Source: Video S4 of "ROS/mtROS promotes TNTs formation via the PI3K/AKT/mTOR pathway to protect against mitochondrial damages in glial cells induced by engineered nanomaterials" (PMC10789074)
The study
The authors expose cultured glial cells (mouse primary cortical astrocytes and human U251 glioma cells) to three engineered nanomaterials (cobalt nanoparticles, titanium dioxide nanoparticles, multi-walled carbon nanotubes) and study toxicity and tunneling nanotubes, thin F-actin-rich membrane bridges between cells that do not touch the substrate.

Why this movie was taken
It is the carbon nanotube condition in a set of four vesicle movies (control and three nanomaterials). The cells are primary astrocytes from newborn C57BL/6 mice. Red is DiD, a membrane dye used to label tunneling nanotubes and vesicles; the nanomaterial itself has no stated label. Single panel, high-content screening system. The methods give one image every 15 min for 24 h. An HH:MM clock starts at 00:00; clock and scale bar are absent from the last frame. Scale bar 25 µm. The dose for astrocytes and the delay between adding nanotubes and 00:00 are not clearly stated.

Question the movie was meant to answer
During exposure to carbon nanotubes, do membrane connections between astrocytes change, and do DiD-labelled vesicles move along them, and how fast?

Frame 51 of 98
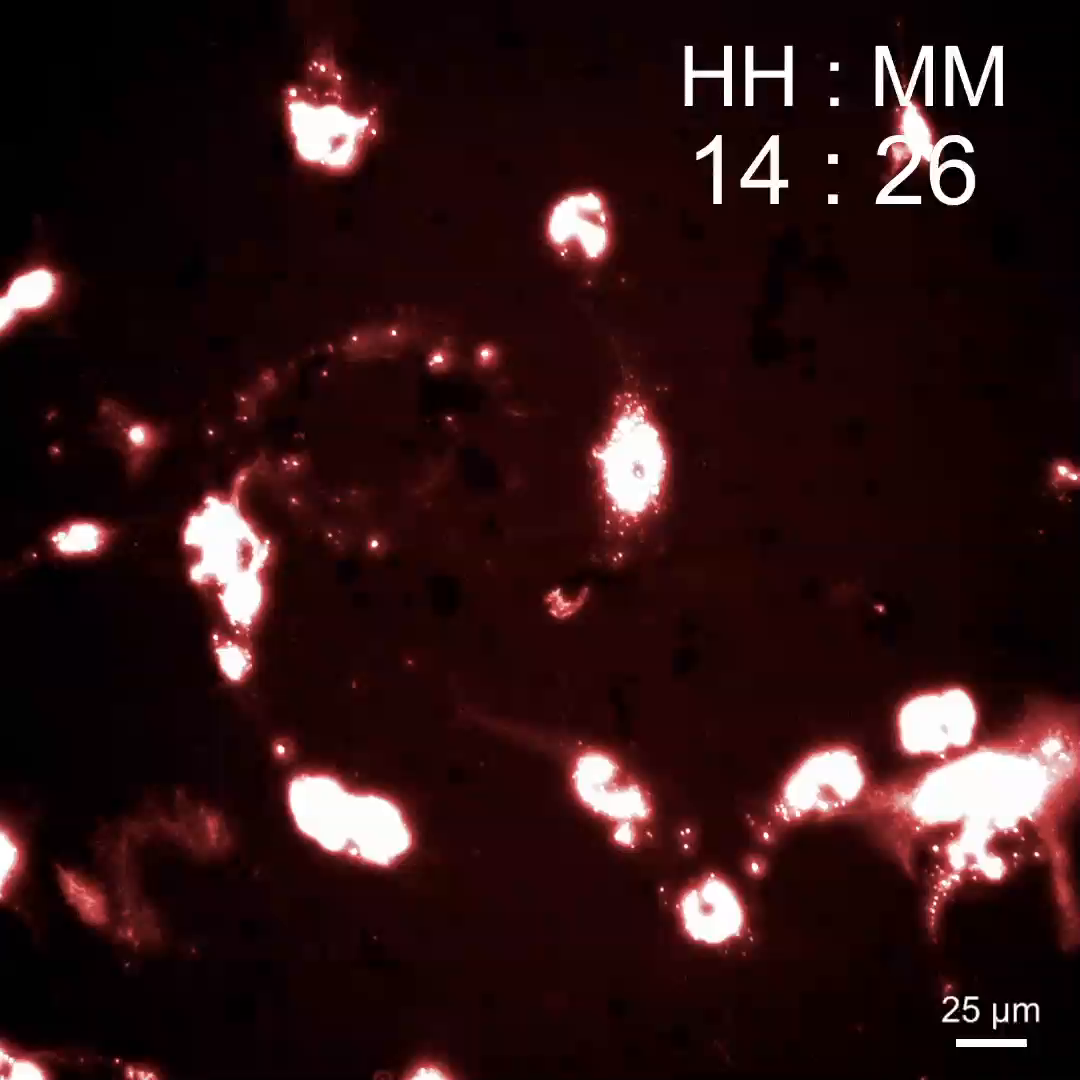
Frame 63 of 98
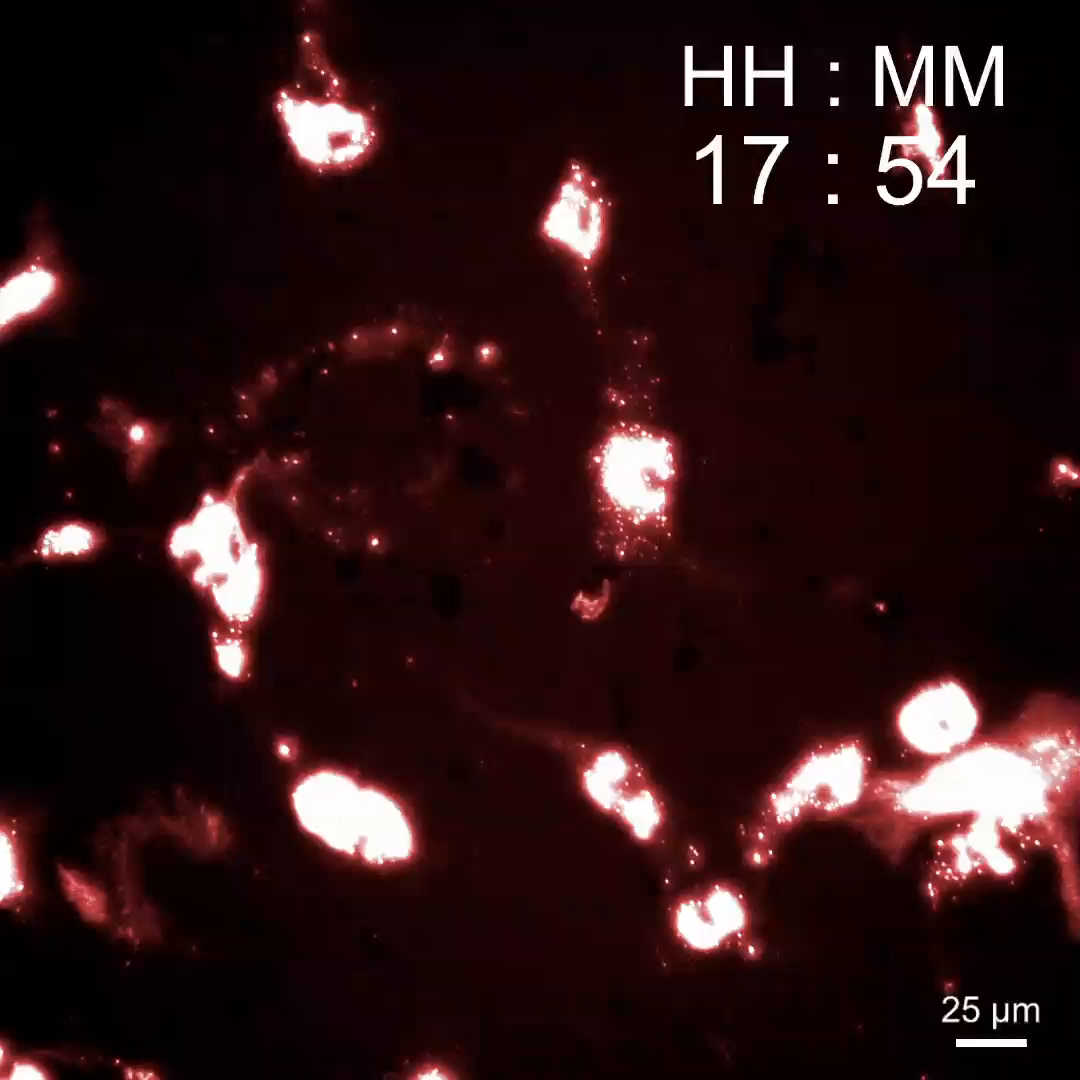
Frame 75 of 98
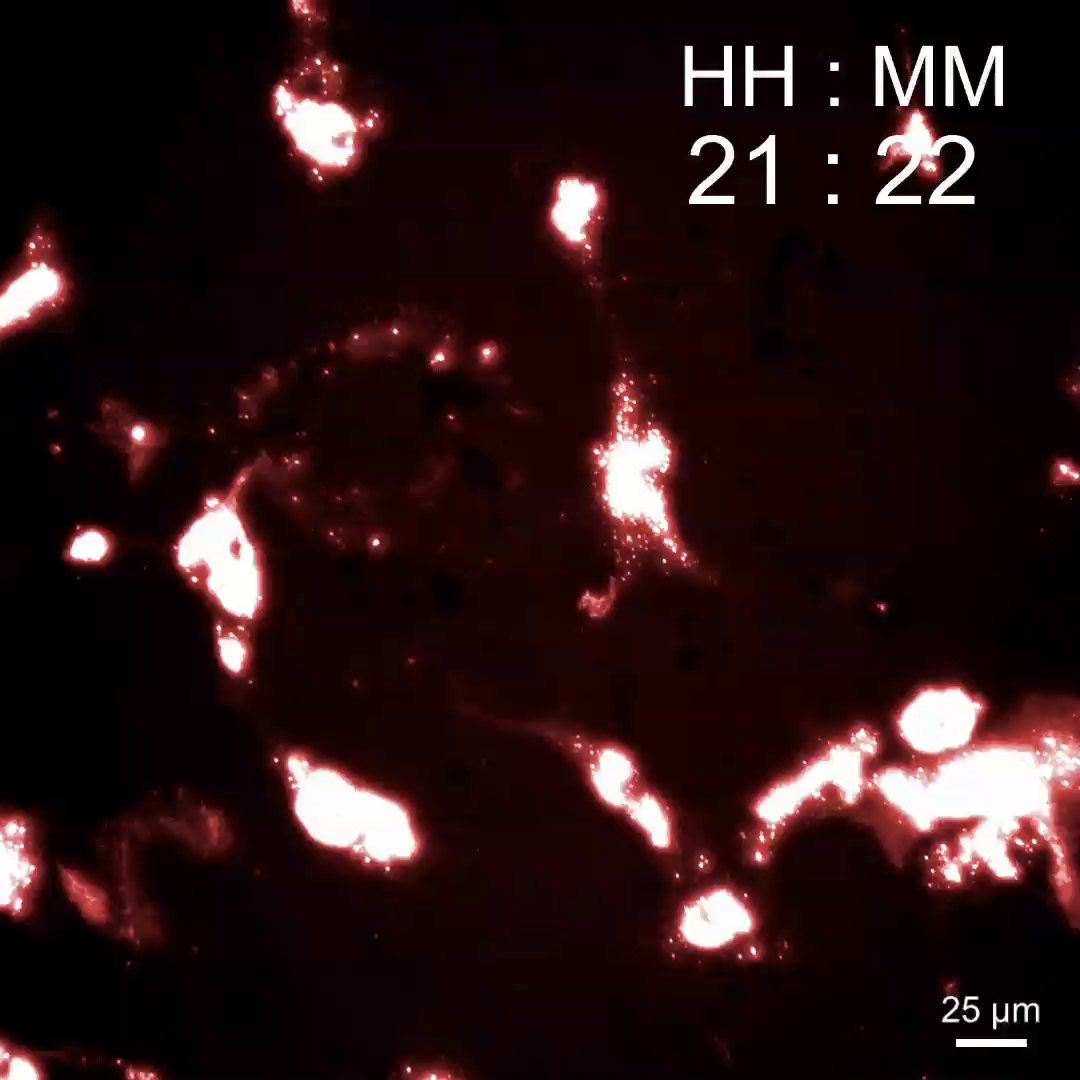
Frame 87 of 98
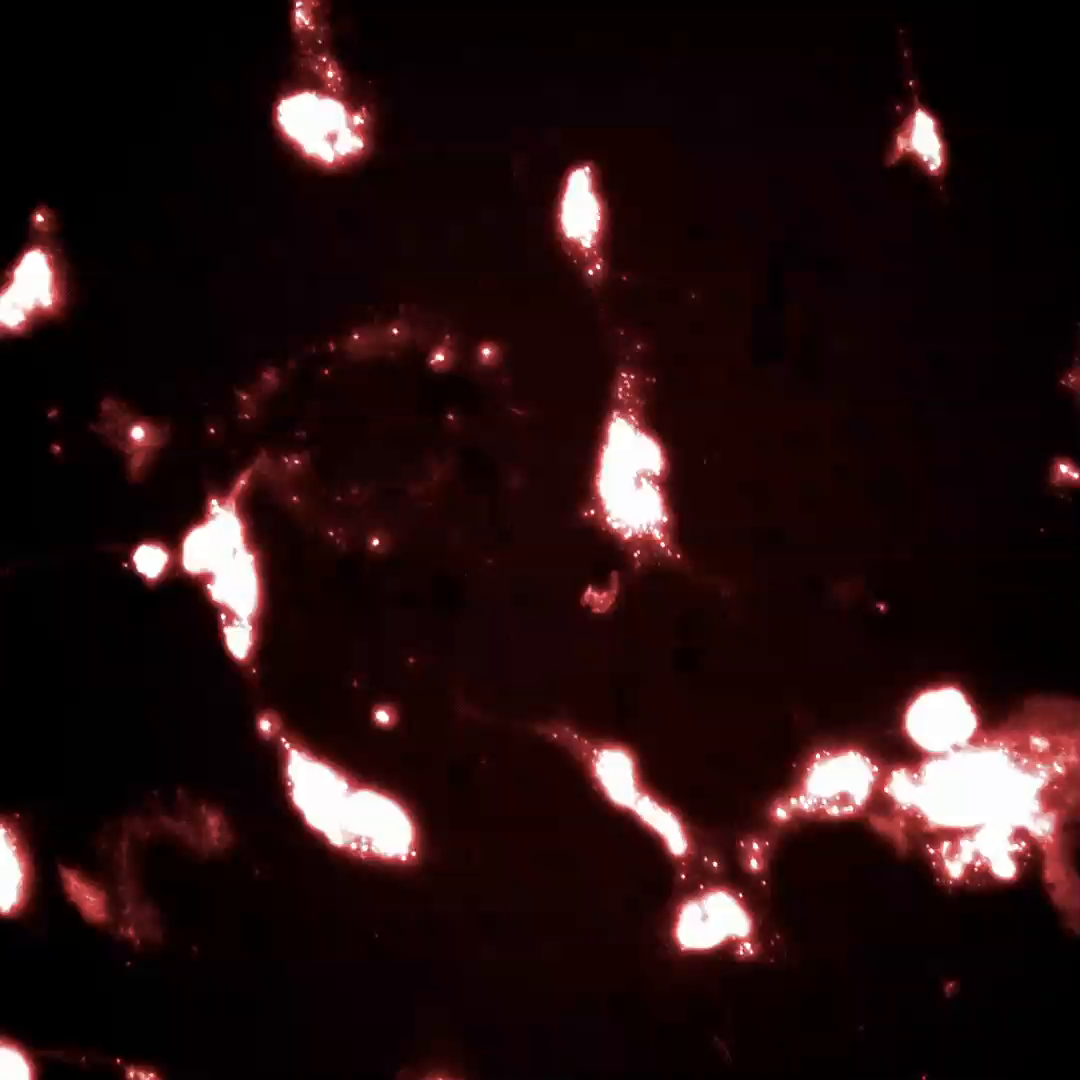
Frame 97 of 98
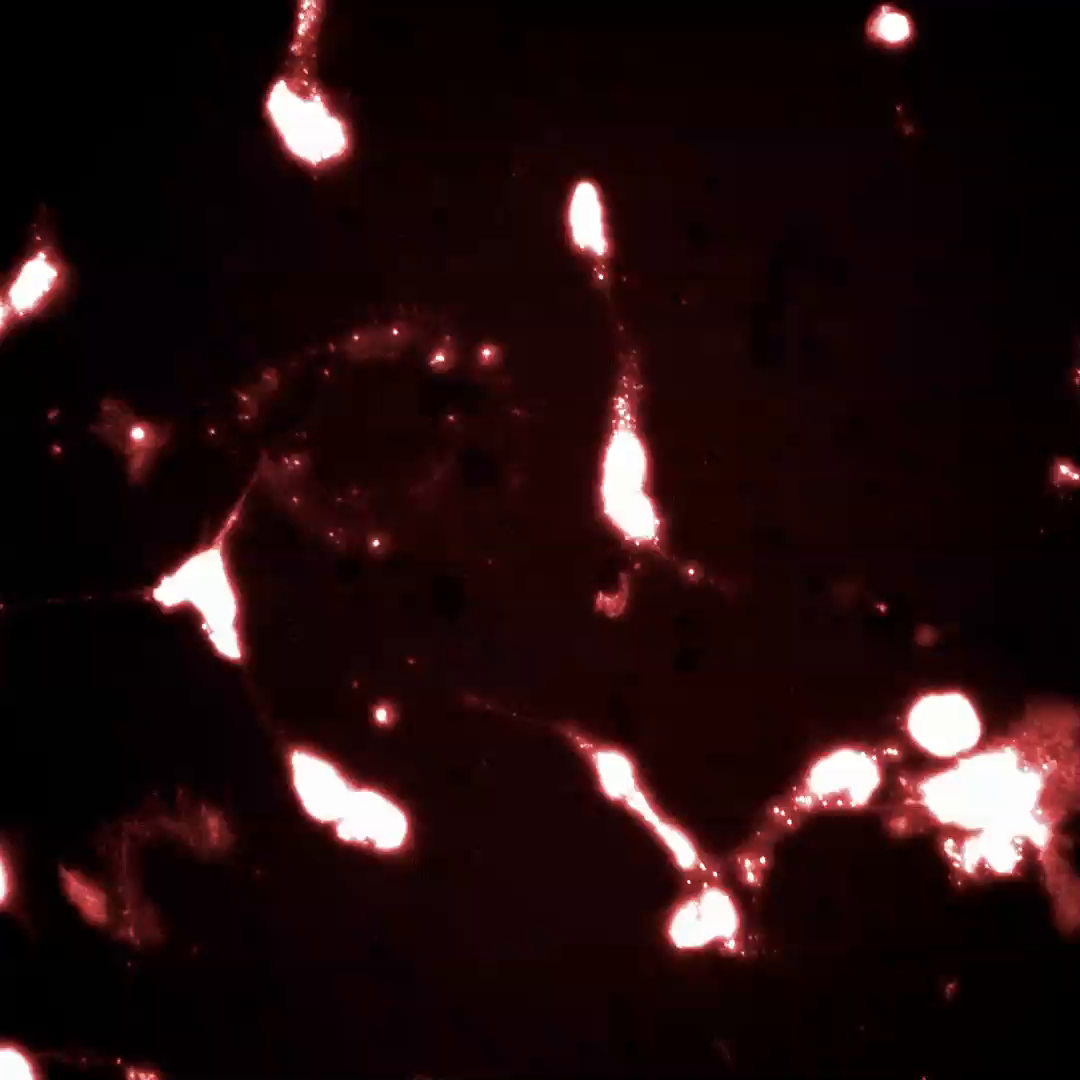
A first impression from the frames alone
Bead traffic goes out and back from one cell on a thread that outlasts its cargo. Seen: after the thread lost its beads (frames 19-44), the lower-left cell takes up a leftover bead. It then repeatedly pushes DiD beads and a short lobe onto the same line and draws them back (frames 72-87). A row of beads is present at frame 94 and nearly gone at 97, while a faint strand remains. No bead is seen entering the upper cell. Inference: the thread may act as a one-ended, reusable extension of the lower cell rather than an open conduit, with a barrier or closed end on the far side. Travelling membrane swellings (pearling) under changing tension would look the same as vesicle traffic. The 15-17 min sampling could hide full crossings.

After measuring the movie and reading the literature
Dye beads come and go inside a cell arm
Dye-filled beads repeatedly appear in, and vanish from, the gap between two astrocytes, and the paper's second-colour movie of the same cells shows a continuous cell arm there in 38 of 38 frames measured, so this one connection is most simply an ordinary cell extension carrying vesicles; whether its far end is closed was not testable.

What could not be tested comes first: with both cell bodies saturated and 15-17 min between images, neither bead identity, entry into the upper cell, nor closure of the far end can be scored. All tool calls were used, and no marker or fast movie exists in the files.

The first reader saw beads of membrane dye leave one astrocyte on a fine thread, return, and leave the thread behind. In this one connection the comings and goings are real. Beads in the gap drop from seven to one between frames 19 and 31. A bright bead beside the lower cell is gone at 72, and from 72 to 96 beads and a lobe appear and vanish on the same line before it clears at 97. Several late frames are repeats. The bead taken up at 72 is not clearly left over, and two small specks do reach the upper cell's edge.

Video S8 is the same field in the mitochondrial channel, aligned within a pixel at four of five frames tested. It shows a tapering arm of the lower cell reaching the upper pair: a ridge at all four positions in 38 of 38 frames measured, unbroken in 16 of 16 close-ups, and about 4-9 µm wide at mid-gap as an upper limit. So the reader was right that this is an extension of the lower cell, but it is not a bare thread that outlasts its cargo. The simplest account, inferred, is that the dye is taken up from the surface, the arm fades in DiD, and what stays visible is endosomes or lysosomes moving through it. A closed far end would be usual for touching cells, and is neither shown nor excluded.

One measurement cuts against this. At frames 82-83, when the DiD lobe is out, the second channel brightens at the same place (44 and 36 counts, against 23-29 before and 26 after) without getting wider. Bleed-through or real swelling would both do this, so travelling swellings stay at about 10%.

In the other DiD movies, beads lie on dim extensions in two of three (control and cobalt), but out-and-back motion was seen in none of the three. The effect of carbon nanotubes is therefore untested. The paper reports vesicle movement but not reversals in the passages read, and boxes another site. The nearest paper opened shows transfer in both directions along nanotubes. What is left as new is this single instance. The practical lesson is that late after labelling a membrane dye alone can make a broad arm look like a nanotube.

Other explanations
1. A true thin nanotube, emptied and reused, with a special barrier at the far end: about 5%. For: beads come and go mainly on the lower-cell side. Against: broad arm in 38 of 38 frames; two specks meet the upper cell edge. A closed end as such is untested, and ordinary cell contacts are closed (established knowledge), so closure alone would not be unusual.
2. Travelling pearls or reversible swelling of the arm: about 10%. For: beads-on-a-string look (frames 80, 94-95) and the second-channel brightening at 82-83. Against: no width increase there or at 80 px (7.4, 5.6, 6.7, 6.7, 8.5 µm at frames 72, 74, 80, 82, 86).
3. Open conduit with crossings hidden by 15-17 min sampling: about 5%, not excluded; beads reach within 0.25-0.33 of the gap from the upper cell. Could hold together with the arm.
4. Fixed remnants changing focus: about 1%; beads change position, debris does not.
5. Editing artefact: about 1%. Repeats and missing clock are real, but changes occur between distinct frames before and after frame 86.

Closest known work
Nearest opened: PMC3302868 (passages), mesothelioma cells with DiI/DiO; uni- and bidirectional transfer along nanotubes and a 15-min-interval movie of cargo blebs going from one cell to another. Same: lipid dye, similar sampling, cargo on connections. Differs: two-colour labelling shows transfer; the passages do not describe cargo going out and back from one cell. PMC10789074 (source, passages opened): reports vesicle transfer, not reversals. Left as new: only this instance of irregular bead bursts on one persistent arm, with no new mechanism shown. Not opened, leads only: PMC3423045 (vesicle mobility in astrocytes), PMC7018976 (beaded nanotube model), PMC11900186 (tension-driven bulging). Back-and-forth endosome motion in cell arms is established knowledge; no paper opened here tests it in astrocytes.

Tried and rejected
Bead linking by kymograph and peaks: identity not recoverable; a check's late list was cut off and redone in 17. Upper-cell intensity as an entry test: not possible, saturated. DiD strand width as tube diameter: unreliable (3-19 µm). My earlier statement that beads in other movies show the behaviour needs no nanotubes: withdrawn, because those movies show beads but no clear reversal. Jump at frame 86: mostly overlay removal (saturated fraction outside the overlay 0.0466 to 0.0442). Eight literature searches gave no report of a reused one-ended nanotube among the listings; weak evidence.

